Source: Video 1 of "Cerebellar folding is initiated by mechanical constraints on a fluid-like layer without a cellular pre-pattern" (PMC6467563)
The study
The authors use the embryonic mouse cerebellum to test physical models of brain folding against measurements of growth, stiffness, stress and cell behaviour at the time folding begins.

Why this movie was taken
It is one of the tissue-cutting experiments used to probe mechanical stress. A live sagittal slice, 250 µm thick, was prepared from the cerebellum of an embryonic day 16.5 mouse (FVB/N strain, no mutation or drug treatment). A stab knife was used to cut radially through the meninges and the outer layer of proliferating granule cell precursors (external granule cell layer, EGL) into the underlying core. The slice was then filmed on a dissection microscope; there is no fluorescent marker. Single panel, greyscale, one image every 10 s for 10 min, starting moments after the cut, so the earliest response is not recorded. No labels, clock or scale bar are visible in the frames supplied, and the cut is not marked in them.

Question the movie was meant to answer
What do the cut edges and surrounding tissue do after a radial cut, and what does this indicate about stress along the outer layer?

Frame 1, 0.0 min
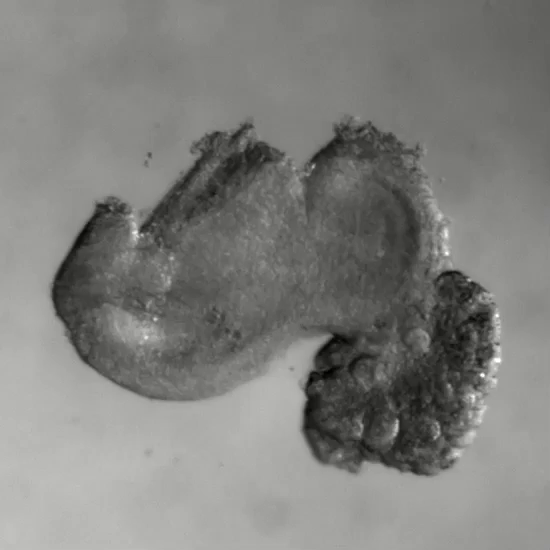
At embryonic day 16.5 the mouse cerebellum is on the verge of folding. From other work, its outer surface is still smooth at this age, with slight fissures appearing about a day later (PMC2246128). Granule cell precursors in the outer EGL proliferate in response to Sonic hedgehog, much of it supplied by Purkinje cells, and spread growth along the surface. The core beneath holds Purkinje cells, other neurons, progenitors and radial glia, whose fibres reach the meninges and can carry radial load.

The radial cut breaks the circumferential continuity of meninges and EGL. An outer layer under tension should pull its cut edges apart, whereas a compressed one should press them together. The fast elastic recoil was missed, so the movie reports slower relaxation from an already altered shape.

The slice is coherent, with a smooth lower margin that is probably ventricular. The lobulated mass at one end is probably choroid plexus, which marks the posterior side, and the neighbouring lobe has a curved band parallel to its surface that suggests layering. Two indentations interrupt the outer contour. The narrow cleft runs radially inward beside the layered lobe and is hard to explain as a fissure at this age, so it is my first candidate for the cut. The wide notch near the anterior end has one wall with layers parallel to it, like outer surface, but a ragged strip runs from its floor into the core, so it could be dissection damage or the cut. An open gap alone does not prove tension, because the knife also separates tissue; movement of the edges will be more informative.

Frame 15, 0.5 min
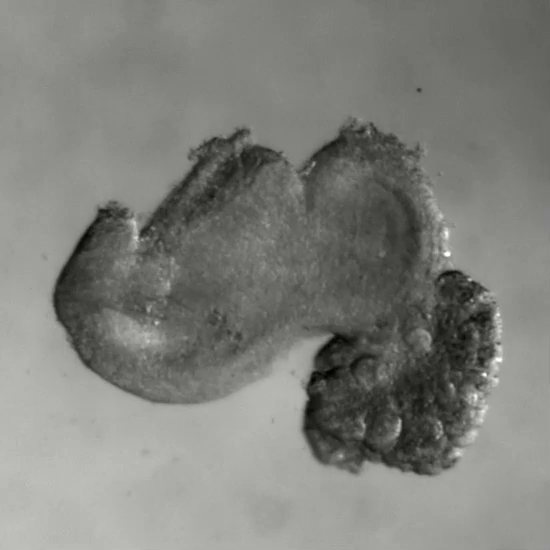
The slice is relaxing quickly, as stress left by the cut redistributes through the tissue. In half a minute the part anterior to the narrow cleft swings by about 1.5° around a point near the cleft's inner end, carrying the lip by the wide notch about 1% of the slice's length toward the ventricular side. The plexus and the core of the posterior lobe keep their shape, so this is bending and not drift of the explant.

The two indentations behave oppositely. Tissue on either side of the cleft's mouth moves apart by about 5%, while tissue across its inner end does not separate and the ventricular waist beneath shortens slightly. The notch's mouth instead narrows by about 4% as its central wall tilts toward the lip. This favours the cleft as the fresh cut, though one lobe rocking on a soft core would move both gaps.

If the cleft is the cut, its separation fits residual circumferential tension, probably released viscoelastically. Cell division is far too slow to produce it. The motion cannot assign that tension to meninges, EGL or superficial core.

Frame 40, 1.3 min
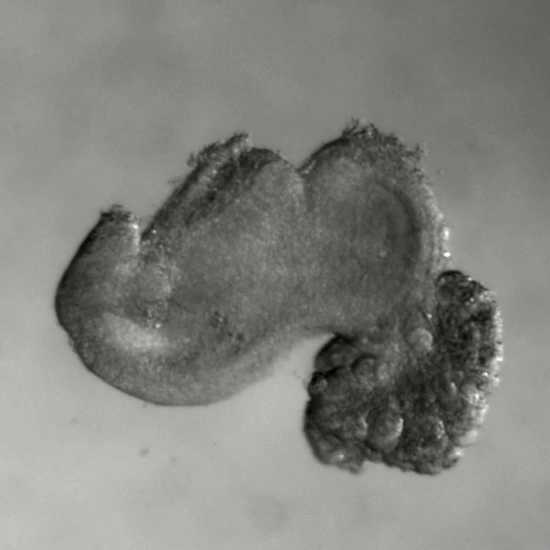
The slice keeps relaxing along the same path, already more slowly, so the remaining stress is being dissipated gradually and without sudden recoil. The central lobe rotates about another 1° and its crest shifts toward the ventricular side and away from the posterior lobe, having covered roughly 2–2.5% of the slice's length since the start. The lip moves as far. The plexus and posterior core stay put, but the posterior lobe's outer rim beside the cleft rolls back by about 1° in the opposite sense.

Both sides of the cleft's mouth are therefore turning away from each other, and the tissue spanning it is now about 7% longer than at the start. The cleft's visible floor has risen toward the surface, perhaps because core tissue bulges out between the edges or because its deep walls meet. The notch's mouth narrows by a few more per cent. If the cleft is the cut, this opening fits circumferential tension in the outer tissue; if the notch is, its narrowing would point toward compression or bending of the central lobe.

Such decelerating creep is probably viscoelastic, with fluid redistributing in the soft core. The slice's weight acts mainly toward the dish, so it does not readily explain sideways rotation.

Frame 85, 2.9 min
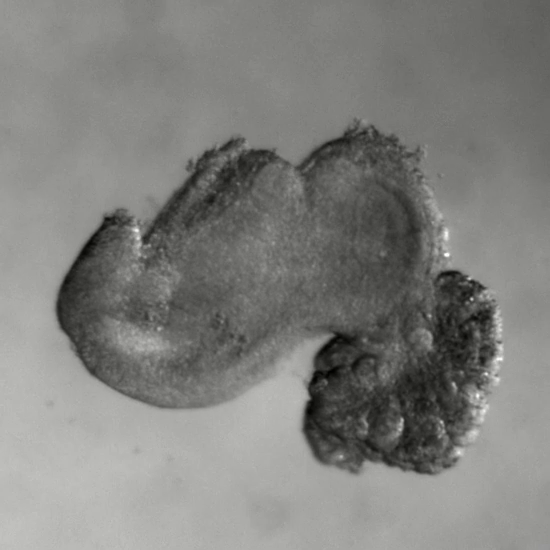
The anterior part of the slice keeps yielding as a bending body, hinged near the inner end of the narrow cleft. Over these 1.6 minutes it rotates almost 1° more: the lip moves about 1.3% of the slice's length toward the ventricular side, and the smooth margin beneath follows nearly as far. The plexus and posterior core hold still, while the posterior lobe's outer rim continues to roll away from the cleft.

Across the cleft, the outer tissue has lengthened by about 8% since the start while the ventricular waist has shortened by a similar fraction, with little change in between. That is the pattern of a bend. Losing a taut outer layer at the cleft would let the slice bend this way, although relaxation of the core alone could produce it too. The cleft's opening has slowed more than the swing of the anterior end, so the outer edges seem to settle before the bulk of the core does.

The lip's tip draws about 4% nearer the central wall, a little more than simple pivoting would give. The notch's rough, granular floor could still be knife damage, but its bright face is only lit obliquely, as are other similarly facing edges, so brightness is no evidence for a cut. Neither gap springs wide or seals, and the missed early recoil may have released most of the stress.

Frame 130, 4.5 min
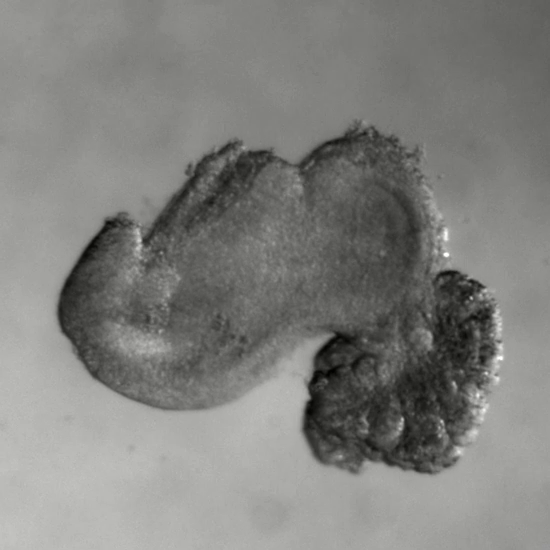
The anterior part is still creeping, with no sudden opening or collapse. It swings a further 0.6° or so: the lip advances about 1% of the slice's length toward the ventricular side and the margin beneath it moves nearly as far, so the lip is carried along and does not bend inward by itself. The notch's mouth accordingly stays almost constant. The plexus and posterior core hardly move.

The narrow cleft changes little in span but its mouth becomes blunter and slightly shallower, as the posterior rim keeps rolling back and the central shoulder flattens. If the cleft is the cut, its edges have nearly finished separating, and they show no tendency to press together, which weighs against strong compression along the outer layer. The continuing swing then probably reflects slower viscous or fluid-driven relaxation of the core.

Granule cell precursors can also relax stress by exchanging neighbours, but in a companion recording of the EGL that takes tens to hundreds of minutes, so it is unlikely to account for movement this fast.

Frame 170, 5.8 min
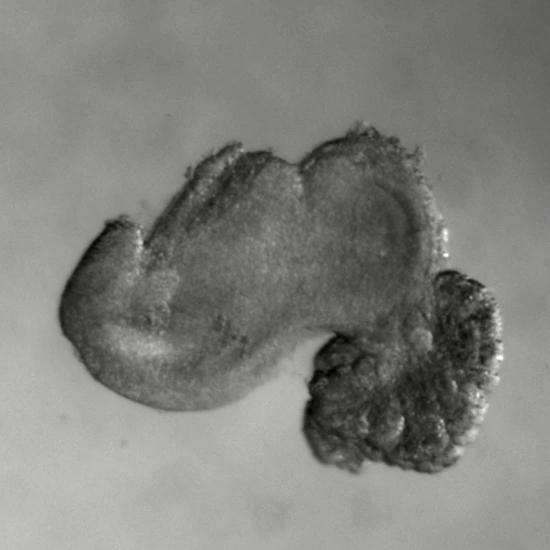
The slice continues to relax and has not yet come to rest. The lip moves another 0.6% of the slice's length toward the ventricular side, and the notch floor, central lobe and smooth lower margin move with it, each less the closer it lies to the narrow cleft. This is the same swing of the anterior part, now adding roughly 0.4°, at about a quarter of the speed of the first half minute. The plexus and posterior core stay put.

The notch narrows by only about 1%, so the lip is not closing on the central wall, which gives no support to strong residual compression if the cut is there. A rough, granular strip continues from the notch floor into the core, as a knife track might, so I cannot exclude that site. The edges of the cleft also hardly separate further. Its earlier opening, the radial slit and the smooth surface expected at this age still make it the likelier cut.

The outer edges on either side of the cleft remain apart while the core goes on adjusting. That would suit an outer layer whose circumferential tension has largely been released, leaving a soft core to relax more slowly.

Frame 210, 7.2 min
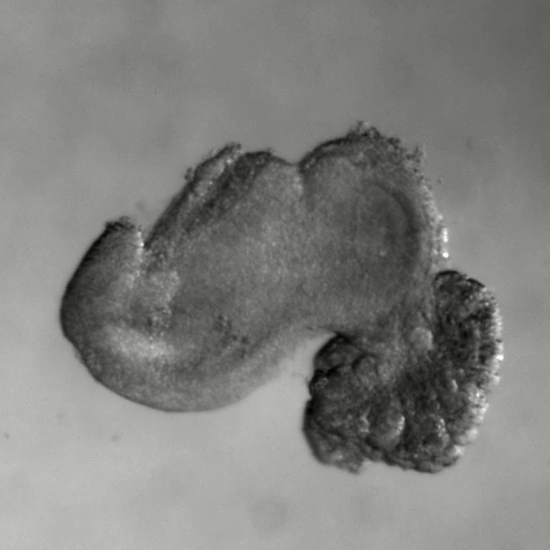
The slice is still creeping, only more slowly. Over these 1.4 minutes the lip moves about 0.5% of the slice's length toward the ventricular side and the central lobe rotates another 0.3°, small shifts but coherent across the whole anterior part. The posterior core and plexus hold their places. A soft, fluid-filled core using up its remaining stress would slow like this.

At the narrow cleft, the likelier cut site, the mouth becomes slightly blunter while the span between its edges changes very little. At the wide notch the two faces close by about 1%, and the granular strip into the core neither spreads nor closes measurably. The meninges and EGL are therefore neither retracting strongly nor being pushed together at either place.

The cells also show no active closure yet: neither gap is being drawn shut by its margins. The persistent gaps thus probably reflect a passive balance, and their near stability cannot reveal how much tension was released at the cut.

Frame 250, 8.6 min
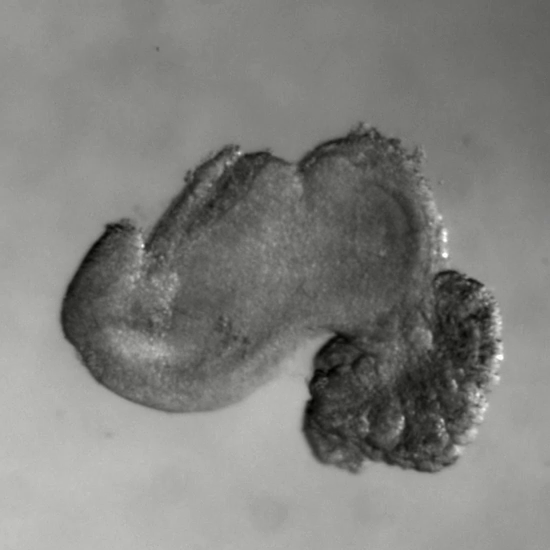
The slice keeps creeping at nearly the same slow rate, with no new response from the cut tissue. The lip moves a further 0.5% of the slice's length toward the ventricular side, and the central lobe and lower margin follow by smaller amounts, so the core is still deforming a little. The plexus and posterior core hold their shape.

Two gaps persist. The narrow cleft, the likelier cut, keeps its edges apart at the surface while tissue across its inner end stays together. That fits meninges and EGL that shortened circumferentially when severed while the deeper tissue retracted less, though a tapered blade would leave the same shape. The wide notch is also a wedge, with the granular strip continuing into the core, but it is narrowing very slightly and not opening.

Because the cleft's edges barely retract further and are not pressed shut, any tension behind its opening has probably been mostly released or balanced by the core. Active wound closure is still not evident.

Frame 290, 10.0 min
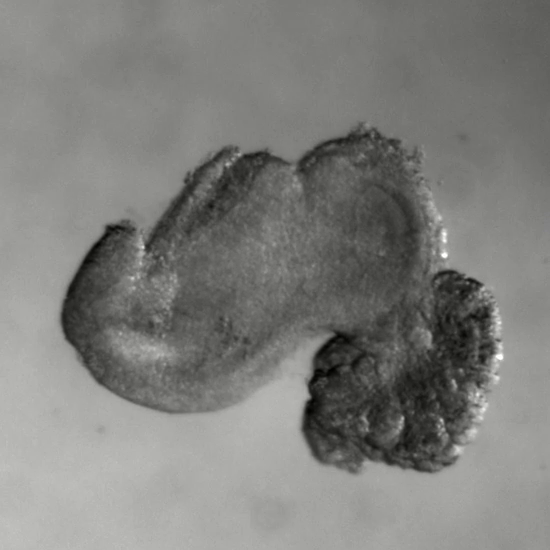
The slice ends the recording close to mechanical rest but not quite there: the lip still moves about 0.3% of the slice's length toward the ventricular side, at roughly a tenth of its initial speed, and the central lobe follows by less. The plexus and posterior core hold their form. The core therefore has little stress left to relax on this timescale.

Over the whole ten minutes the anterior part swung about 5° around the inner end of the narrow cleft. The outer tissue across the cleft lengthened by about 10%, half of that in the first half minute, while the ventricular waist shortened. If the cleft is the cut, as I think likelier, its edges moved apart, which fits circumferential tension in the outer tissue and argues against compression. If the notch is the cut, its mouth narrowed by about a sixth without sealing, which would suit bending or weak compression.

The movie cannot separate a taut EGL from tension carried by meninges or superficial core. EGL cells that rearrange over tens of minutes may themselves hold little lasting stress, so meninges or fibres are plausible carriers. Active wound closure has not become evident by the end.

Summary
At E16.5, granule cell precursors expand the EGL over a slower-growing core (PMC10911135), with meninges outside and radial glia spanning the depth. The surface is still smooth (PMC2246128). A radial cut breaks the outer layer's continuity, so the slice must find a new force balance. Here that adjustment was a bend that slowed throughout. The part anterior to the narrow cleft swung about 5° around the cleft's inner end: 1.5° by 0.5 min, half by 1.3 min, about four-fifths by 4.5 min, with slow creep continuing to 10.0 min. Its lip travelled about 6–7% of the slice's length toward the ventricular side, nearly a third of it after 4.5 min. Outer tissue across the cleft lengthened by about 10%, half of this by 0.5 min, while the ventricular waist shortened. The posterior lobe's rim rolled away from the cleft, but its core and the plexus hardly deformed. The wide notch's mouth narrowed by roughly a sixth, half of this by 1.3 min. This course suits viscoelastic relaxation, probably with fluid movement. Cell division and neighbour exchange in the EGL are too slow to explain the early phase, and no active wound closure was seen.

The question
The movie answers it partly, because the reading depends on which gap is the cut. The narrow cleft is the likelier one: it is a radial slit where no fissure is expected at this age, and the slice hinges there. Its outer edges moved apart from 0.0 to about 2.9 min and then nearly held, which fits circumferential tension in the outer tissue and argues against compression. In a companion slice cut beneath an intact outer surface, the outer arc bent in the opposite sense, as would be expected if an intact taut layer restrained it, though that cut was different and it is no clean control. If the wide notch, with its granular strip into the core, is the cut, its edges drew slightly together, as weak compression or bending would give. The movie does not assign tension to EGL, meninges or core. The unmarked cut, missing early recoil and lack of an uncut control limit the conclusion.

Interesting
1. The central lobe's crest covers about half its total displacement by 1.3 min, but the cleft's opening is half complete by 0.5 min. The outer tissue may recoil faster than the core, which relaxes as a viscous or poroelastic material would. Confidence is high for the slowing, moderate for the difference, low for the cause. Track surface beads in cut and uncut slices, starting before the cut.

2. The narrow cleft opens across its mouth while its visible floor rises toward the surface. If it is the cut, core tissue may be bulging out between retracting edges, as expected when a taut layer holds in the core. Confidence is low, because rolling edges or deep walls that meet would also make it look shallower. Image the cut in 3D with labelled EGL, meninges and radial glia.

3. The posterior lobe's core keeps its shape while the anterior part bends. The posterior lobe may be stiffer or anchored through the plexus, or the anterior end may simply be a longer free arm. Confidence is high for the difference, low for the explanation. Repeat with the plexus removed, map stiffness by indentation, and cut the posterior lobe instead.

